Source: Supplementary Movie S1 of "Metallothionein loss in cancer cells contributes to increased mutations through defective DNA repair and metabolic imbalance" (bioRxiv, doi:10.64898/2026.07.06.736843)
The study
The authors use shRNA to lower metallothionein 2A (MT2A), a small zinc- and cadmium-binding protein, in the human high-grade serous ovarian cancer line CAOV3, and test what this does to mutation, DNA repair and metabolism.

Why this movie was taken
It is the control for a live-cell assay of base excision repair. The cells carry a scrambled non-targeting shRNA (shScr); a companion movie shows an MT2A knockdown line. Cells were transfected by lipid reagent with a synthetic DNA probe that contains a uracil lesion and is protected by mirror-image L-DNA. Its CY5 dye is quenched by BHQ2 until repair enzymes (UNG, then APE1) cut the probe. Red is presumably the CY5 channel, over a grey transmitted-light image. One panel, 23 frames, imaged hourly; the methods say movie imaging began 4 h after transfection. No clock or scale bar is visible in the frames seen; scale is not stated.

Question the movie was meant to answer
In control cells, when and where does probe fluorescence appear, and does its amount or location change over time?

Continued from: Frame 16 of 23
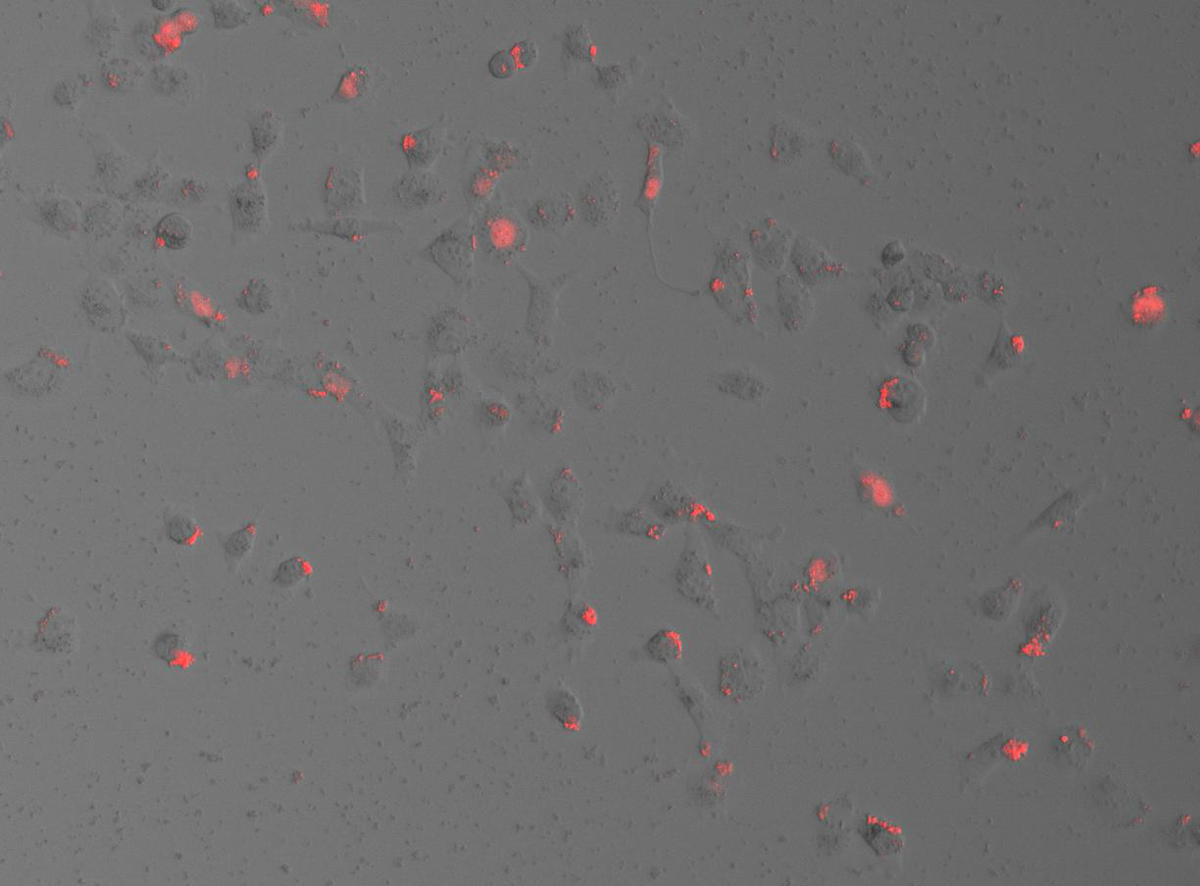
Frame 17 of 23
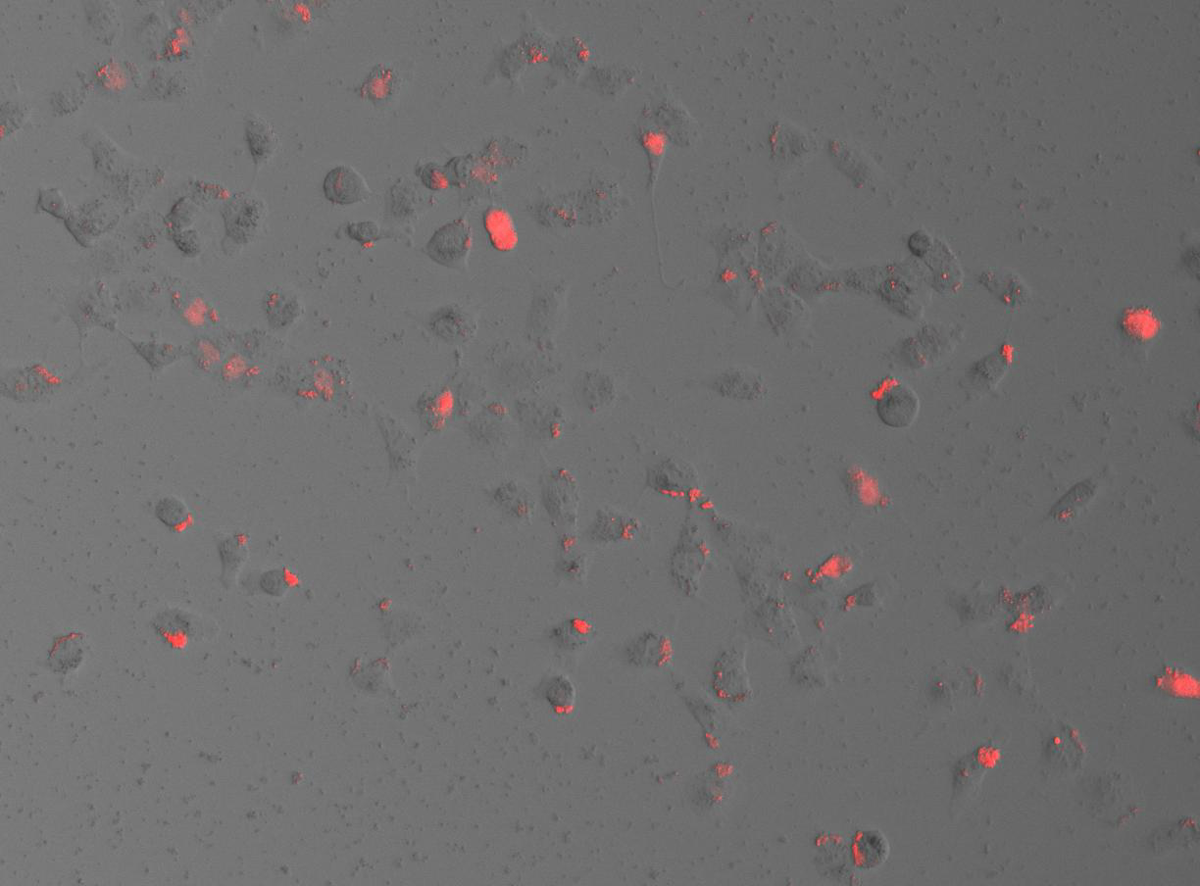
Several control cells are rounding or dividing about 20 h after transfection, and this reshapes their probe signal. The flattened cell left of the spindle cell has drawn in to an oblong body with a slight waist, filled edge to edge by CY5 that an hour ago formed a central patch. The waist fits a cell already beginning to divide. Nuclear envelope breakdown would let cleaved probe mix through the cell in this way. Its measured signal has nearly doubled, but a tall, rounded cell stacks more dye under each point of the image, so the gain need not mean more repair. The cluster cell whose smooth patch appeared last hour has likewise become compact and bright.

The crescent-bearing cell is now fully rounded, leaving its clumps along and partly outside its edge while its interior stays dark. That favours complexes stuck to the surface or to retracting membrane over probe trapped deep inside.

New cleavage probably continues: a cell near the centre gained a compact patch where it had puncta, and an upper-left cell a fainter one. The elongated cell has dimmed, so loss continues as well. A bright cell newly at the right edge lit up out of view.

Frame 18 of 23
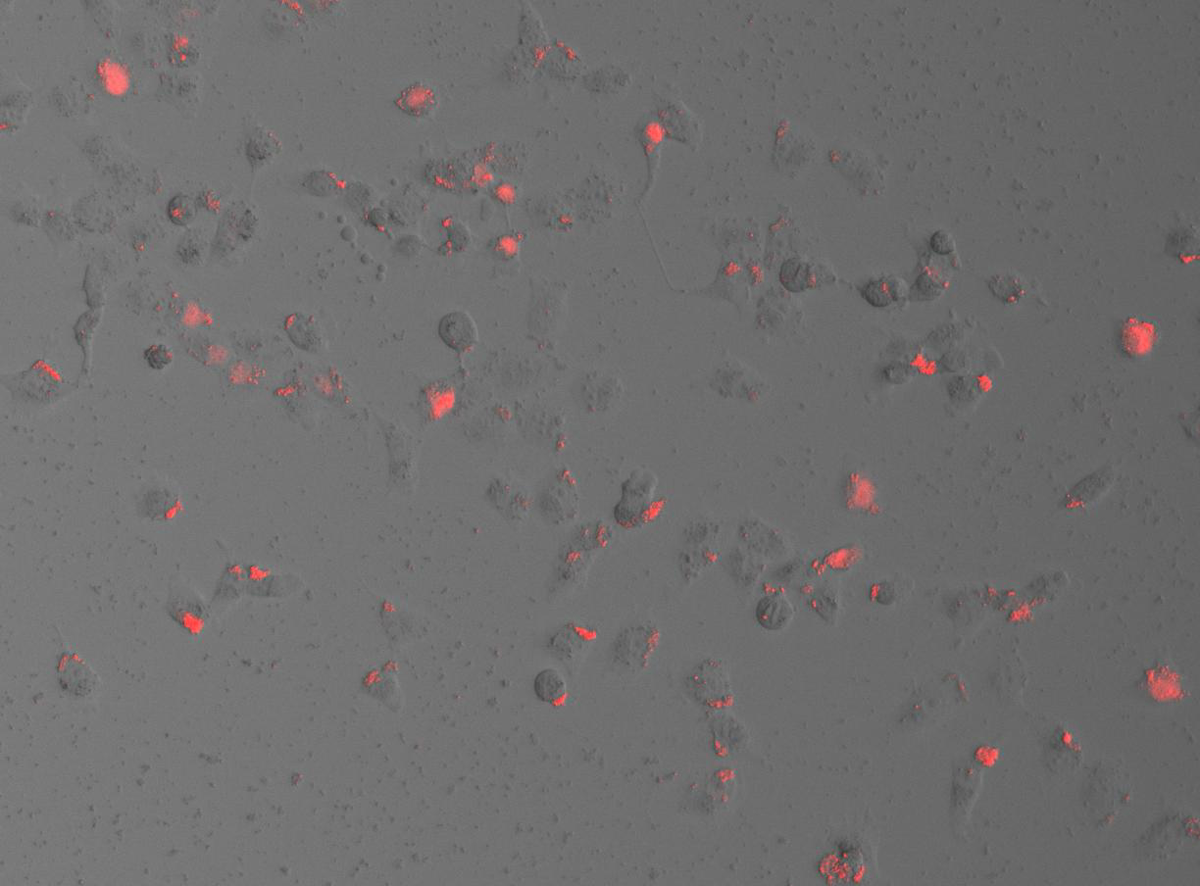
Division now explains much of the change in probe signal, about 21 h after transfection. The waisted bright cell left of the spindle cell has become two small cells, each with a compact CY5 patch. They share the signal almost evenly, about 52 to 48, and their sum is close to what the flat mother cell held two hours ago. Cleaved, soluble probe that mixed through the cell at mitosis would be split this way, and the rounded cell's extra brightness was largely a matter of shape.

The rounded crescent-bearing cell has probably divided too, but its clumps sit between two still-dark cells. Mitosis therefore did not visibly expose that probe to UNG and APE1, as expected for complexes stuck outside or sealed in membrane. Two other rounded, mostly dark cells show a central bar that fits a metaphase plate.

An upper-left cell with a faint patch has become almost filled with bright CY5. Its signal rose nearly fivefold within the hour, well beyond what rounding alone did to the dividing cell, so release of more probe and new cleavage probably contributed. Small round bodies newly left of the divided bright cell may be fragments of a dying cell, so death may also be removing some cells.

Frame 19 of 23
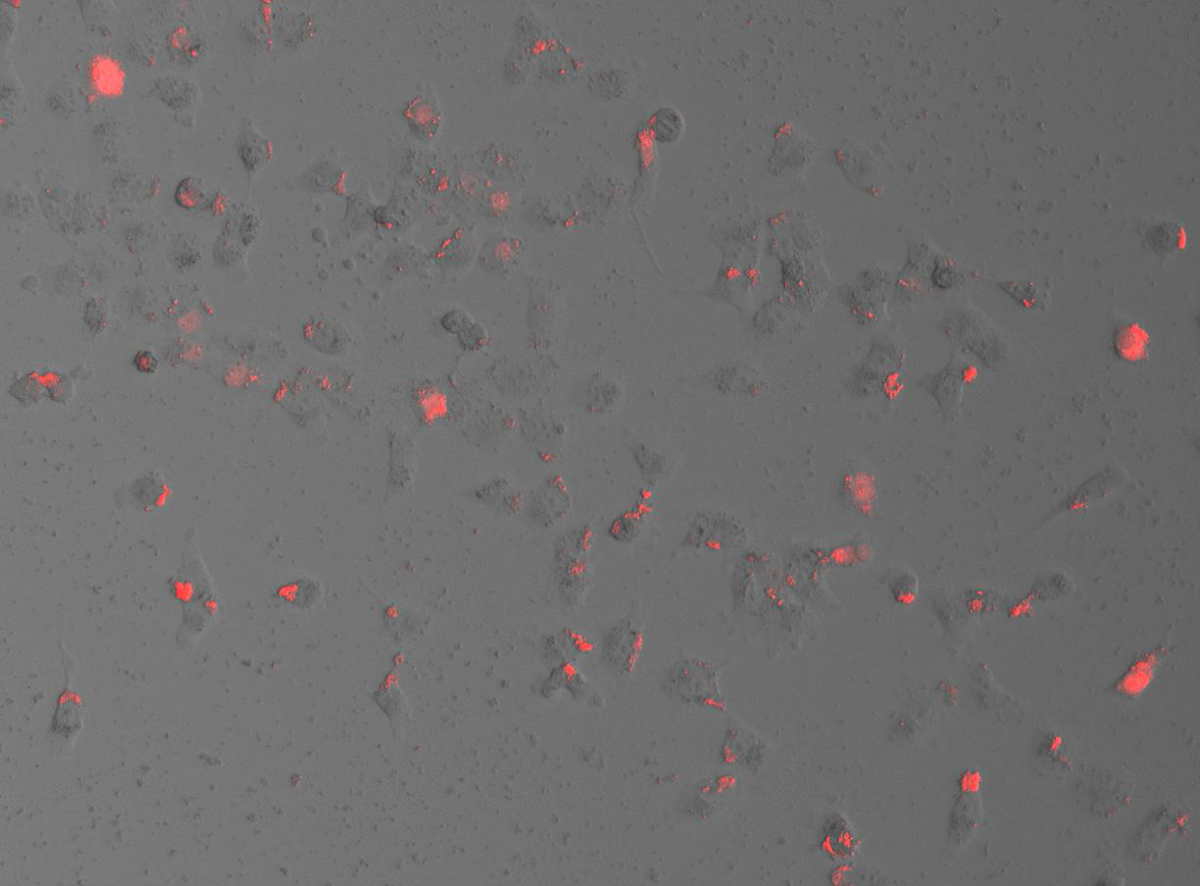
Several control cells are leaving mitosis and re-spreading about 22 h after transfection, and one pair's cleaved probe is falling. The two daughters left of the spindle cell have both dimmed to broader, softer CY5 patches. Flattening explains part of the drop, but together they now hold only about half of what their mother held when she was flat, before mitosis. Cut fragments have therefore probably been lost, or spread into thin cytoplasm too faint to detect.

The rounded dark cell near the centre is now two small cells. A barred cell at the lower right is no longer rounded, and flattened cells with puncta occupy its place, consistent with completed mitosis. The spindle cell's neighbour has rounded with a central bar, so it has probably reached metaphase.

The crescent-bearing group has re-spread with clumps still at cell margins and interiors dark, so that probe remains uncut or sealed off after division. The upper-left cell that filled last hour has gained about another two-thirds while widening, so its rise is continuing and is not just contraction. The bright cell near the lower right edge has drawn into a polarised shape with puncta along its tail. Its brighter body probably reflects concentration, though new cleavage is possible.

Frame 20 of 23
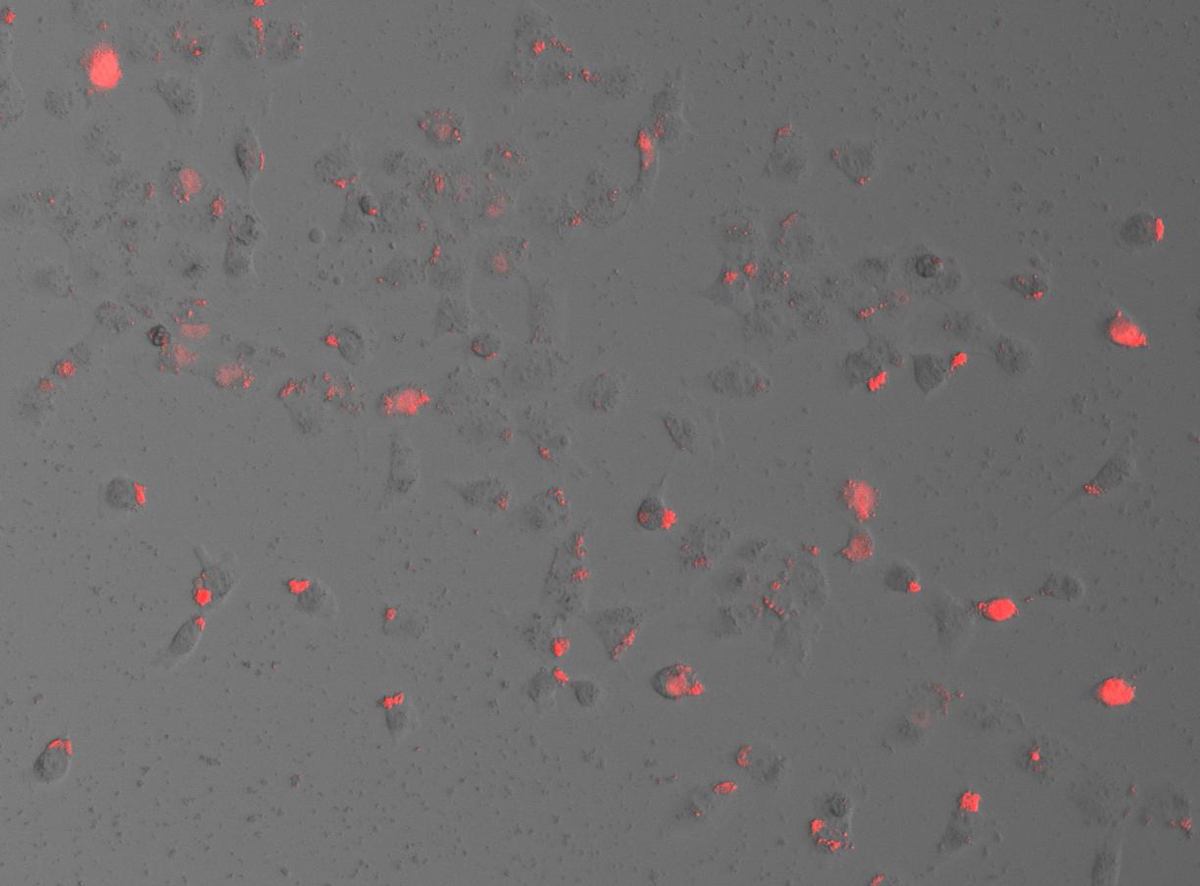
Two more control cells have probably released trapped probe into reach of the repair enzymes, about 23 h after transfection. At the lower right, a flat punctate cell and its neighbour held only clumps an hour ago; between their dark neighbours there is now a compact cell almost filled with CY5. Gathering those clumps seems unlikely to give so much extra signal, so rapid escape and cleavage fits better, although damage to a contracting cell could also expose probe. Near the bottom centre, a flat cell with marginal puncta has become compact and gained a broad internal patch, while keeping edge clumps.

An upper-left cell, rounded with rim signal last hour, has flattened around a softer round patch that fits a nucleus. The spindle cell's barred neighbour has re-spread, supporting mitosis.

The lower-right polarised cell has lost its tail and become a bright oval, so shape still affects its intensity. The crescent-bearing group remains dark inside beside its clumps, so late switching is still selective.

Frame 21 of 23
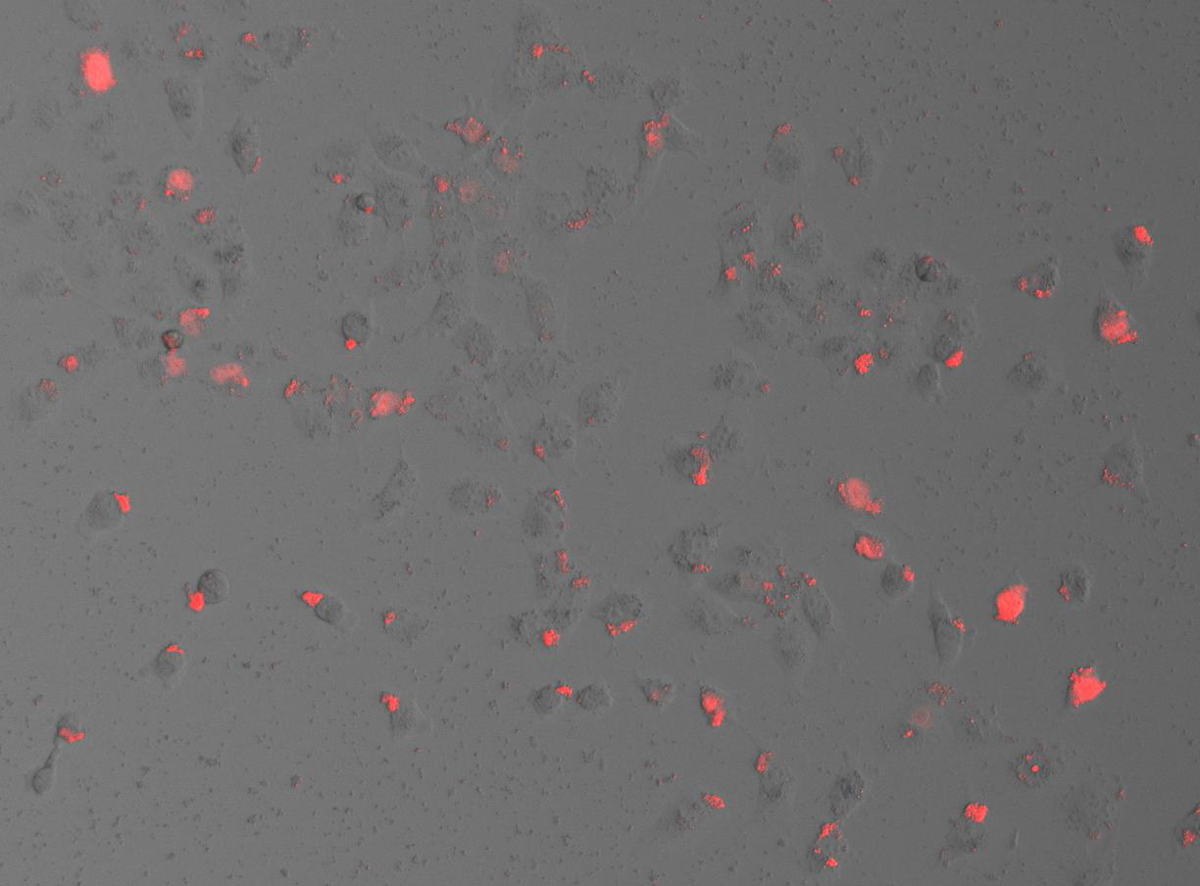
About 24 h after transfection, the control cells keep gaining cleaved probe while they divide, crawl and change shape. CY5 over the field rose by about a seventh this hour, part of a steady climb rather than a synchronous jump. The upper-left cell's round patch has nearly doubled in signal while widening, and two oval patches in the left-hand chain have risen roughly 1.7-fold and twofold. Gradual gain in stable, nucleus-shaped patches fits continuing cleavage. The compact cell that switched on last hour at lower right has gained about a third more signal while broadening and pulling away from its dark neighbours, which favours vesicle escape and cleavage over terminal damage. The oval below it has moved and become angular, with clumps at its margin, yet remains bright, so shape alone does not explain its signal.

At lower left, one rounded cell has become two bodies joined by a thin bridge, with the clump on only one; this fits late cytokinesis and unequal sharing. The newly patched bottom-centre cell has apparently become two also, one keeping nearly all its signal. If so, most of that signal probably sits in clumps or vesicles rather than freely soluble probe. Further up on the right, the lower of two neighbouring labelled cells has contracted and brightened, so concentration could explain its gain. Many other cells retain marginal clumps beside dark interiors, so probe access still varies greatly.

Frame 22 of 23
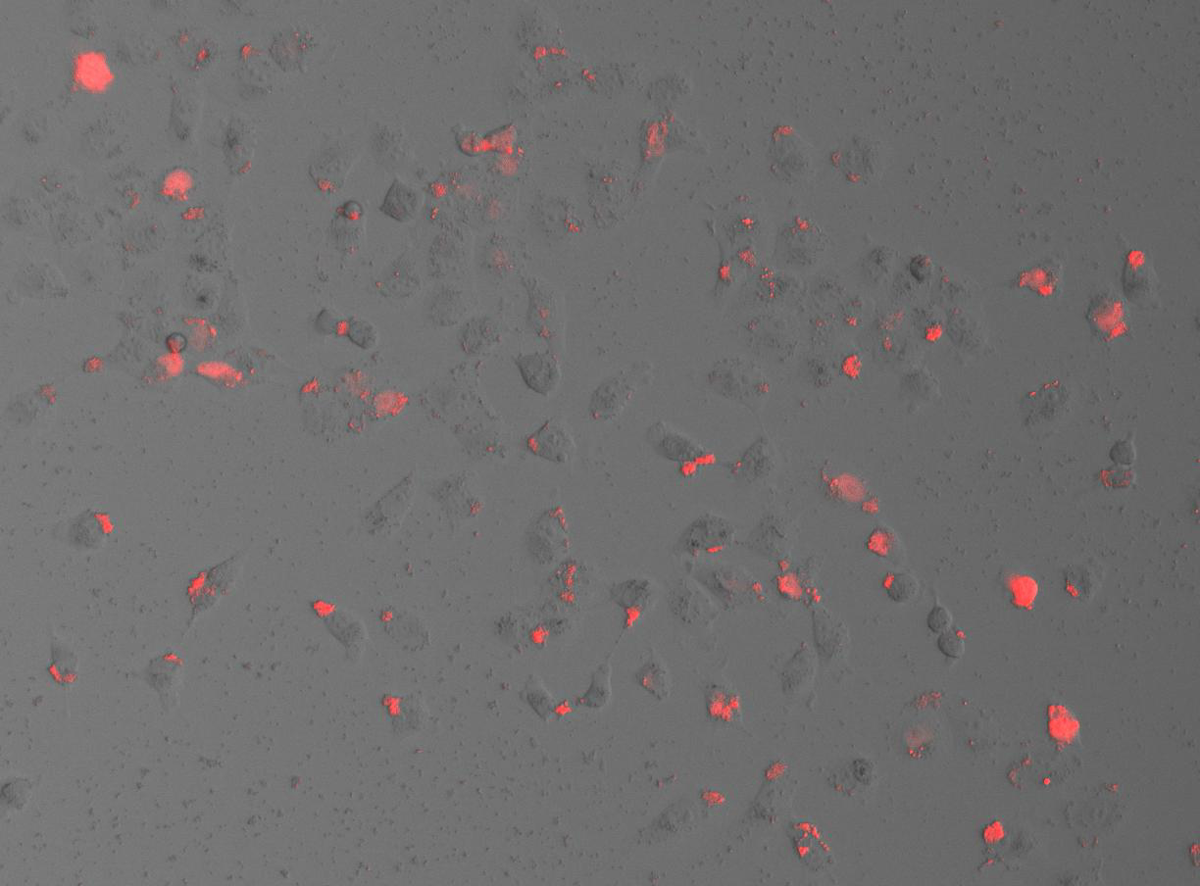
Division and new release both reshape probe signal about 25 h after transfection. The lower-left bodies that shared a thin bridge are now well apart, and only one carries the clump, so cytokinesis has probably finished with unequal inheritance. At lower right, a spread cell is now a touching pair with puncta on one member. Near the right edge, another pair has formed with most puncta in its lower cell. All four cells look dark inside, so division again did not visibly expose this probe to UNG and APE1. By contrast, a labelled cell left of top centre now has two lobes, both containing diffuse CY5 with a bright clump between them, as expected if soluble probe is shared in division.

In the cluster left of that lower-right pair, scattered puncta have given way to a compact, bright CY5 patch. Signal there rose about fourfold, more than gathering the puncta should give, so vesicle escape followed by cleavage is likely. The labelled cell that contracted last hour has flattened, with CY5 in clumps on one side and a darker interior, yet its total signal has not fallen, so concentration alone does not explain its earlier gain. The oval patches in the left-hand chain have brightened again, one more than doubling. The brightest lower-right cells remain strongly labelled as they change shape.

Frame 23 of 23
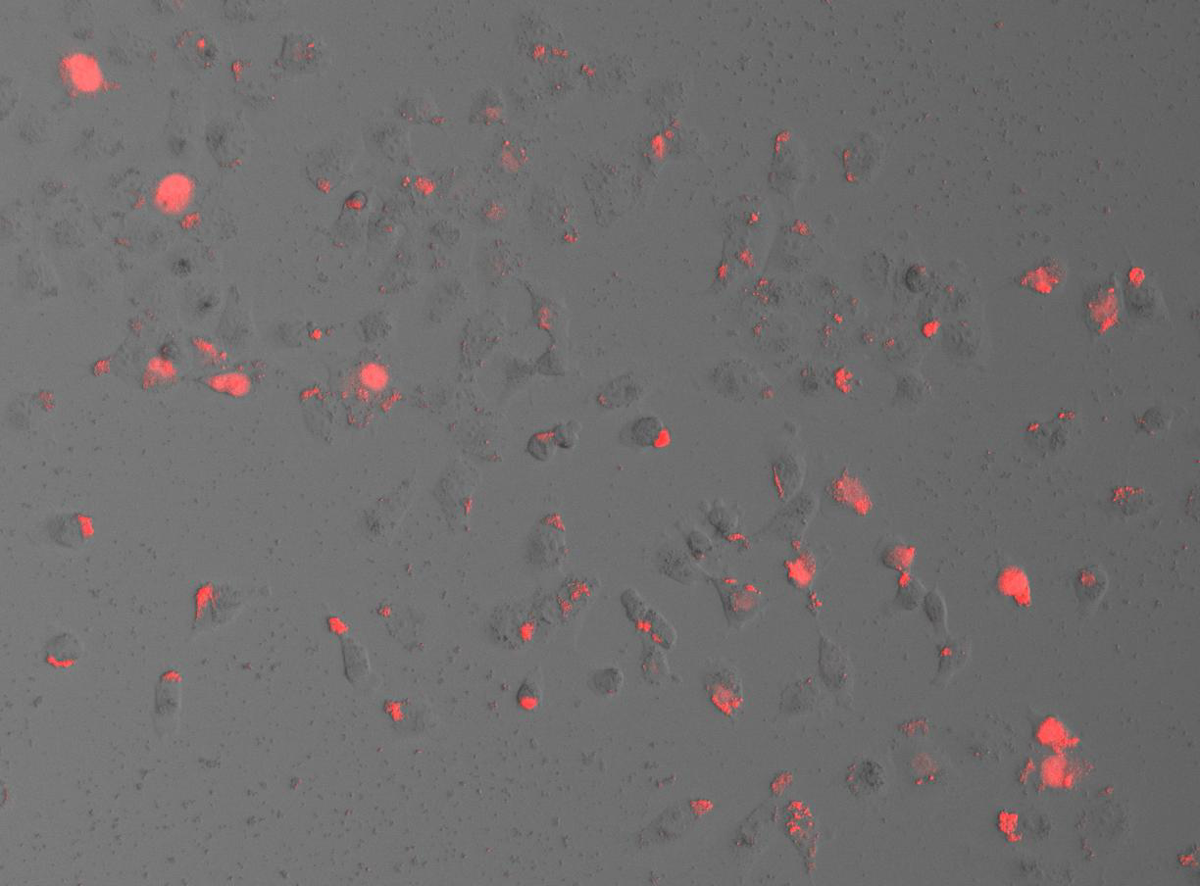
The control cells end the movie about 26 h after transfection still switching on, dividing and losing probe signal out of step. CY5 over the field rose by about a quarter in this last hour, the largest hourly gain in total signal. At far lower right, where one cell was intensely CY5-positive, two adjoining bodies are now. The lower one lies where a spread, punctate neighbour was and still has clumps at its sides, and the combined signal nearly doubled, so that neighbour probably switched on; division of the bright cell is less likely. In the left-hand cluster, a bright, smooth, round patch now sits inside a ring of clumps, fitting a nucleus collecting cleaved probe while other probe stays in vesicles or at the surface. The upper-left patch has become a large, smooth disc with more than twice its earlier signal, and the clumps beneath it are gone. Further escape and cleavage fit this, but mitotic rounding, which nearly doubled the signal of an earlier dividing cell, could contribute.

Loss continues: the two-lobed bright cell left of top centre has given way to separate, re-spread cells with fainter patches and speckles, so division and flattening account for part of that fall. The dark lower-right pair has separated and elongated, supporting completed division.

Overall, signal rose from almost nothing, first broad in a few cells at 6–7 h, then in a growing but fluctuating minority. Most cells still hold only marginal clumps, so delivery remains entangled with repair activity.

